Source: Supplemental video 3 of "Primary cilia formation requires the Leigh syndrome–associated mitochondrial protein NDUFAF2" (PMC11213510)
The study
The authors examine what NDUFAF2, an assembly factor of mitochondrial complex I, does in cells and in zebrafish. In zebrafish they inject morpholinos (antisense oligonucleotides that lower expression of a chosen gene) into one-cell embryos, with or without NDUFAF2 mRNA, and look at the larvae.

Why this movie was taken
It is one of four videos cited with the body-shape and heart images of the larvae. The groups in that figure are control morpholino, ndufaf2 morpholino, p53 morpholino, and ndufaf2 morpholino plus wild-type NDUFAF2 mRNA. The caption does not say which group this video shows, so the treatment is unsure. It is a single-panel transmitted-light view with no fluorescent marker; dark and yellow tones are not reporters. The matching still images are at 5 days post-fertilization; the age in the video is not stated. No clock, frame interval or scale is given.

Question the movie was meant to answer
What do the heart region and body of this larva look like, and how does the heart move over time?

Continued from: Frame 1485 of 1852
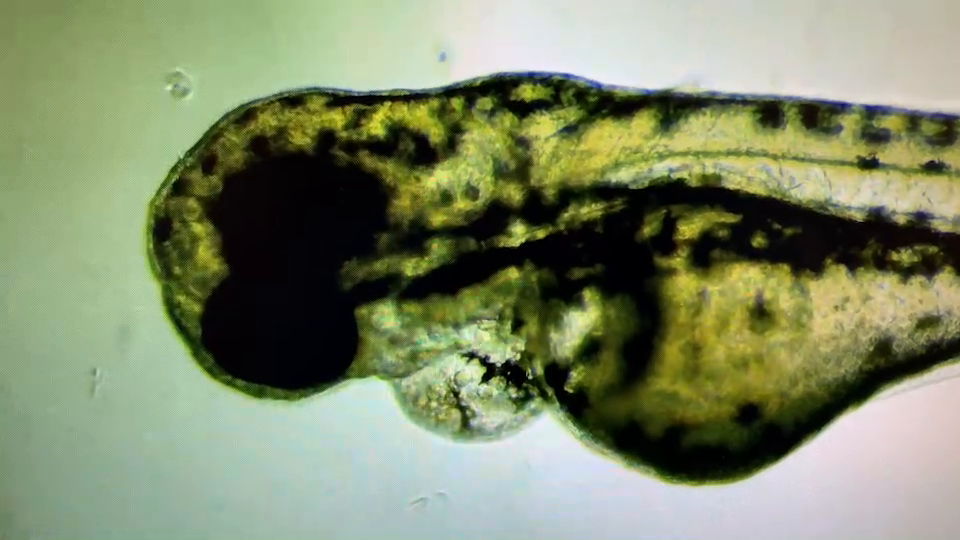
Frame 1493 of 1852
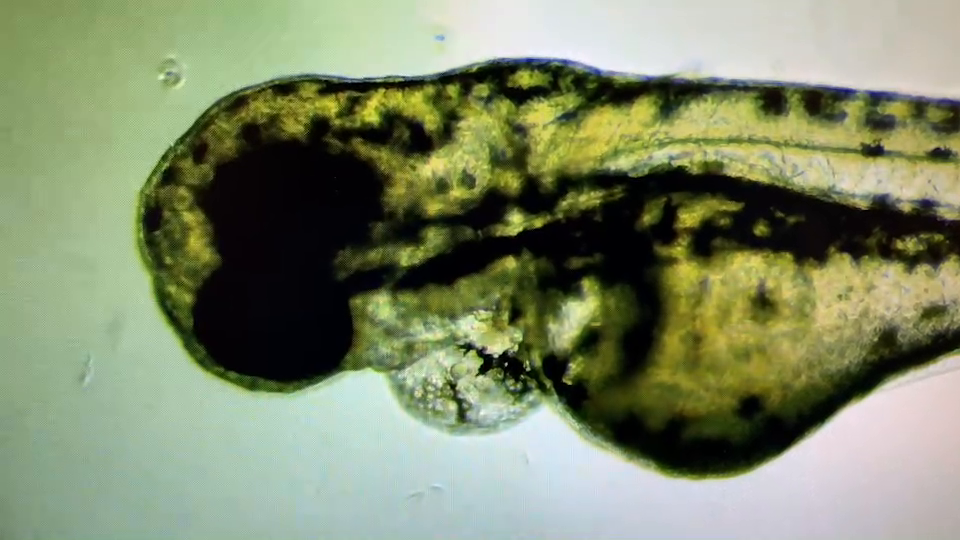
The heart makes the opposite half of the beat. The upper, rear chamber refills, so tan returns above the melanophore cluster, while the front, lower chamber loses its tint. Together with the previous few frames this completes one full cycle in about 15 to 16 frames, matching the rhythm elsewhere. The lower chamber's emptying suggests that the probable ventricle has ejected its blood, although the outflow toward the gill arches is not visible and some backflow into the atrium cannot be excluded.

The bulge keeps its outline, and the pale pocket near the expected venous inflow does not change with the beat. The trunk muscle and notochord show no bend. The whole larva appears slightly larger, head and trunk alike and together with the spacing of nearby particles, because the camera magnification rises; this is not body stretching.

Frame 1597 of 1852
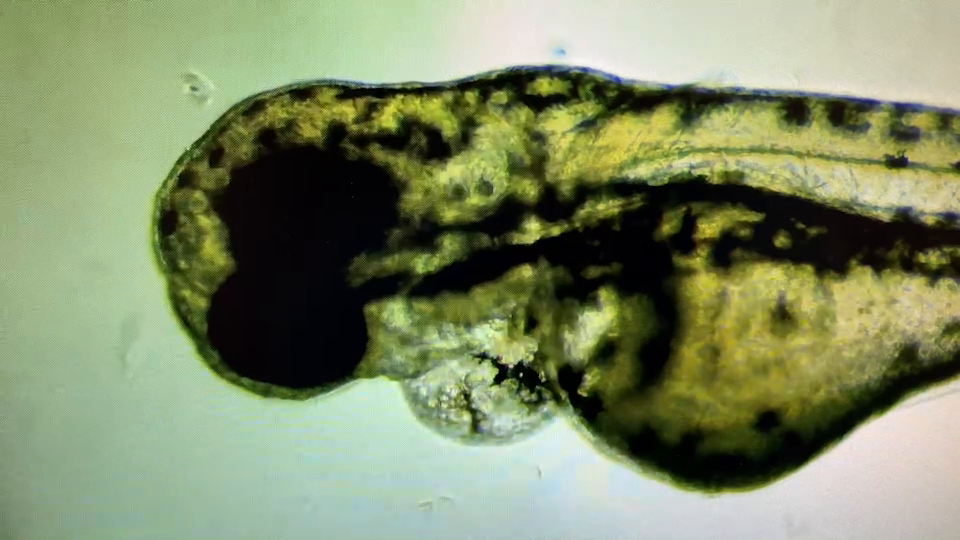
The heart beats about seven times, with the two chambers still alternating and each beat lasting about 15 frames. The upper, rear chamber is full at both ends of the interval, and between them it empties and refills on every cycle. The tissue's changing brightness is therefore the beat itself. The camera's magnification rises and then falls during this stretch, yet the rhythm continues through it, which is further reason to place the change in the heart.

The bulge keeps its size relative to the body, and the pale pocket near the expected venous inflow does not pulse. In the trunk, the notochord, muscle and yolk-surface melanophores move together without bending or shortening, so the larva makes no swimming effort. A small particle travels tailward along the back of the head while others barely move relative to the body, which fits a local current or a swimming microbe.

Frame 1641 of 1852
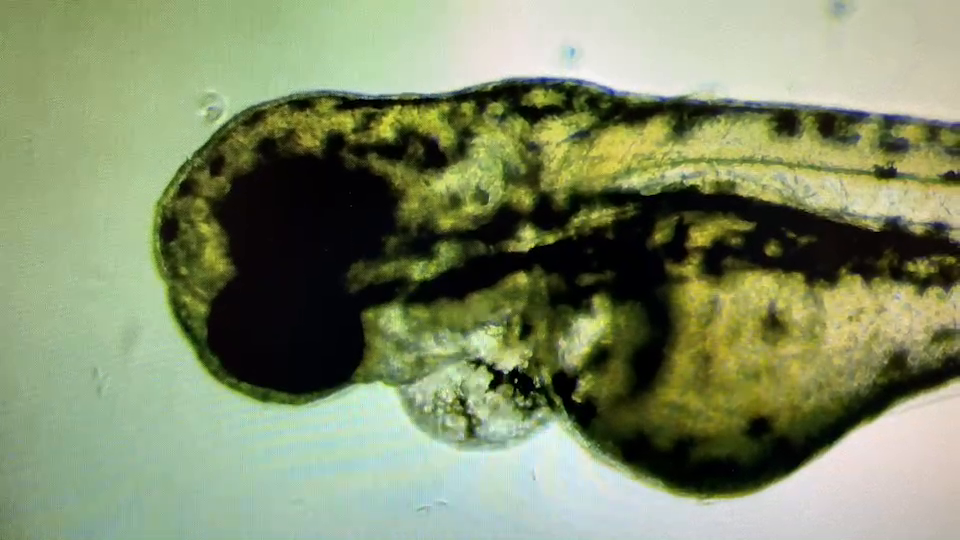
The heart beats three times here. It starts and ends with the upper, rear chamber holding blood and the front, lower one largely cleared. Between those moments the upper tissue turns bright and flecked as the chamber empties and the beaded region darkens with blood. The two fillings stay opposed on each beat, so a roll or focus change, which would alter both places at once, does not explain them.

The bulge keeps its size, and the pale pocket near the expected venous inflow does not visibly empty. The back comes slightly closer to the belly in this view because the whole larva appears about 1 to 2 per cent smaller, in length as well as depth; the camera has moved, and the body has neither rolled nor contracted measurably. The notochord and trunk muscle stay unbent.

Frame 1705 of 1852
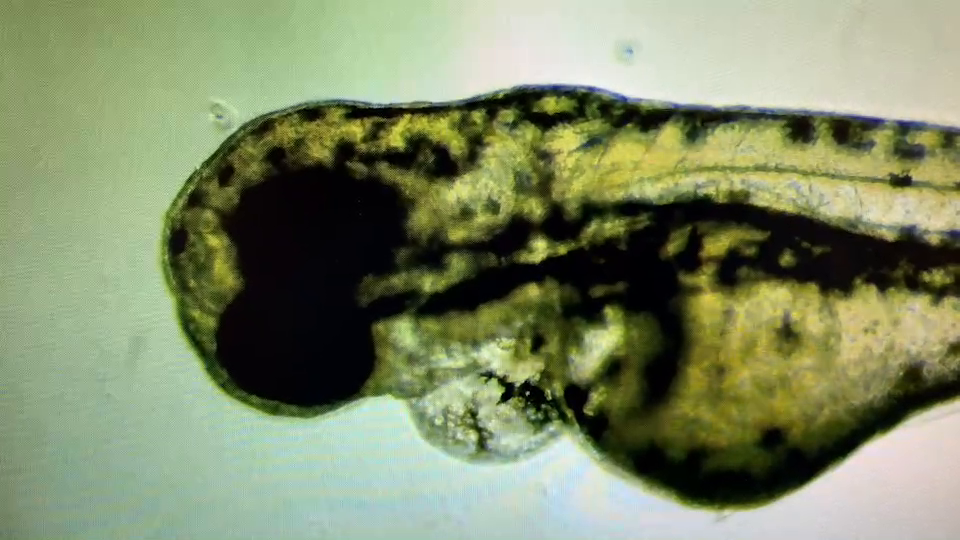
The heart beats about four times. The upper, rear chamber holds blood at both ends of the interval because a whole number of beats separates them; in between it clears and refills while the front, lower chamber does the reverse. The probable otoliths vary only in sharpness and do not follow this cycle, so loss of sharpness is not the source of the heart signal.

The yolk shows a smooth, curved edge around a pigment spot on its upper side, possibly a pectoral fin lying flat over it, though the rear limit of the rounded yolk ball would also fit. The edge and spot hold their positions relative to the yolk pigment. If this is a fin, its muscles are not beating it visibly, in keeping with the unbent trunk. A particle above the back travels tailward past the larva, which fits a local current or a microbe.

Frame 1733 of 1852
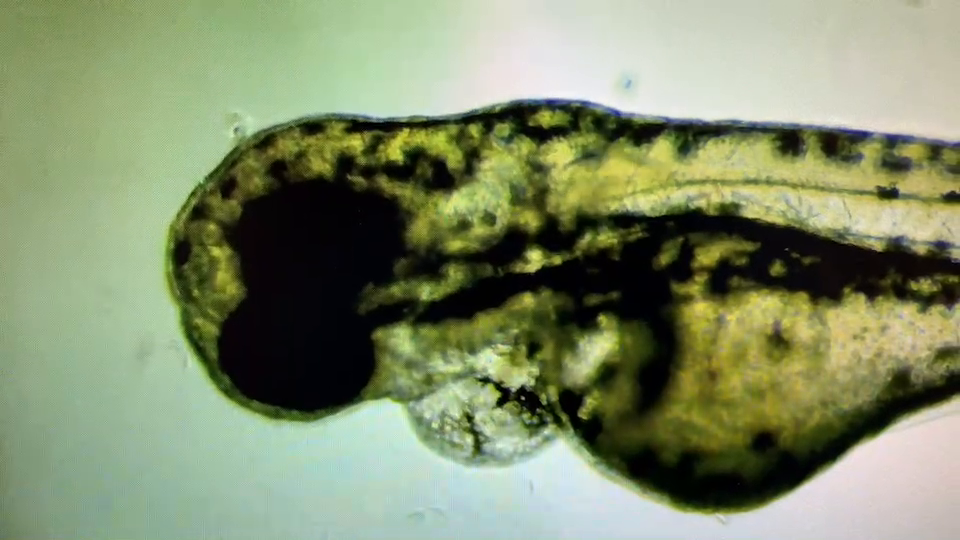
The heart beats about twice in this short interval. The upper, rear chamber is full at the start and at the end, and between those moments its tan patch fades and returns while the front, lower chamber tints and clears. The similar first and last views are two matching phases of the rhythm, not a heart at rest. The bulge keeps its size, and the pale pocket near the expected venous inflow stays steady.

The back moves closer to the belly in this view because the whole larva appears about 2 to 3 per cent smaller, head and trunk together, so the camera has moved and the trunk has not contracted. The particle above the back closes in by more than that change can explain, so it is really approaching, carried by local flow, sinking, or swimming as a microbe. The curved edge and pigment spot over the yolk stay together, so if this is a pectoral fin, it is still not beating.

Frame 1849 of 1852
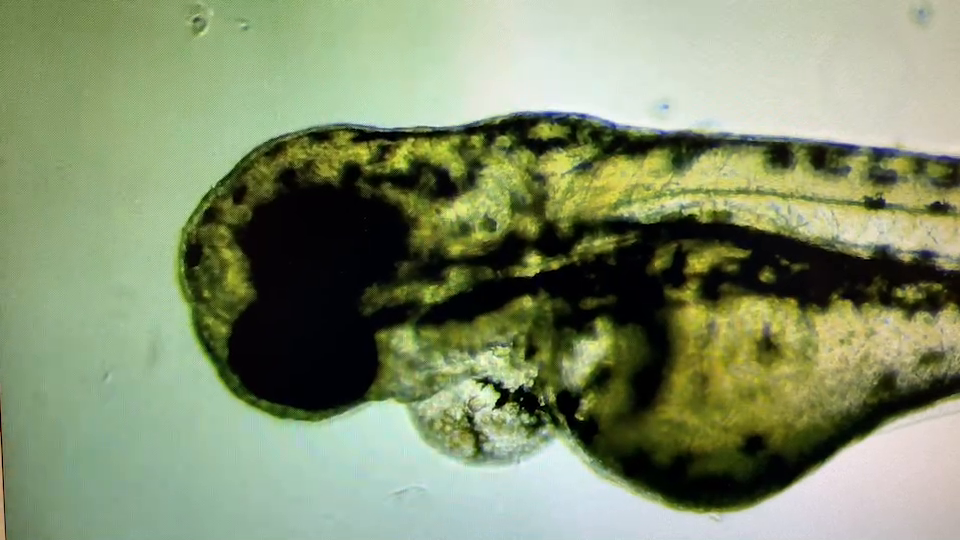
The heart is still beating as the recording ends, with seven to eight beats in this interval at about 15 frames each. The last moment catches the front, lower chamber holding blood and the upper, rear one cleared. The rhythm has been regular throughout, with no pause and only a slight slowing. The movie therefore shows a working two-chambered heart within a persistent bulge. It cannot show the volume pumped, the forward flow in vessels, or whether complex I is altered.

Fine lines in the front trunk muscle, perhaps fibres or segment boundaries, become clearer while the notochord stays unbent, so this is sharper focus rather than contraction. The curved edge over the yolk also stays still. A particle beside the head holds its place, then moves off forward and away while those near the back barely shift, which suits a swimming microbe better than a broad current, though local flow is possible.

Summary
The zebrafish heart normally draws venous blood into the atrium from the front of the yolk, and the ventricle pumps it toward the gill arches. Its muscle needs continuous ATP, partly supplied through complex I. In this larva the heart beats from the first frame to the last. A brownish tint, probably blood, alternates between an upper, rear chamber beneath the throat (probably the atrium) and a front, lower chamber in the bulge (probably the ventricle). The two stay half a cycle apart, so one fills as the other empties.

The heart makes about 123 beats with no pause. A beat takes about 14.4 to 14.8 frames in the first 325 frames and about 15.2 around frames 1205–1421 and 1733–1849, a slowing of a few per cent. Frames 1477, 1485 and 1493 show one full cycle: upper chamber full, lower full, upper full again. The bulge's wall moves very little with each beat, and the bulge does not swell or drain over the recording.

Trunk muscle makes no swimming bend, the yolk stays bulky and the tissue does not turn opaque. Camera movement, zooming and filming from a monitor explain most displacement.

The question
Yes, in large part. Body form is clear (frames 1, 513, 1849): a nearly straight visible trunk, dense eye and body pigment, a large yolk, a bulging heart region, and no evident protruding jaw or inflated swim bladder. The tail is out of view.

Heart motion is regular and two-chambered. If the recording runs at 30 frames per second, the rate is near 120 beats per minute; that frame rate is my assumption, and a much faster beat that only appears this slow is possible in principle but not physiologically likely. Control larvae 5 to 7 days old in one study averaged 188 beats per minute (PMC11413934), but temperature, anaesthesia and age are unknown here. Among the paper's four videos, counted in frames, a beat takes about 12 in Video 1, 68 in Video 2, 15 here and 13 in Video 4. If capture speeds match, this heart is slightly slower than those in Videos 1 and 4 and far faster than that in Video 2. Output, valve leakage and which chamber leads cannot be read. With treatment unknown, the appearance cannot be assigned to NDUFAF2 loss.

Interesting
1. The heart fills much of the bulge: tissue moving with the beat reaches close to the outer wall. In Video 2 a small beating strip lies within a large clear sac. The bulge here may thus be a displaced or enlarged heart with little excess fluid. Confidence is moderate. Measure chamber and pericardial volumes by light-sheet imaging of a cardiomyocyte reporter.

2. The beaded, rounded bodies over the front chamber stay still while blood tint comes and goes behind them (frames 1–61). They are probably cells of the skin or pericardial covering; similar beading lies over the heart in Videos 1 and 2. Confidence is moderate. Image with skin-cell and endothelial reporters, plus a lipid dye.

3. Pigment looks advanced while the yolk remains large and jaw and swim bladder are inconspicuous, yet the heart is rhythmic. If the larva is 5 days old, growth or yolk use may be impaired more than the heartbeat; a younger age would explain it too. Confidence is low to moderate. Stage siblings by time, measure yolk area daily, and record heart rate with tracked red cells in the same fish.

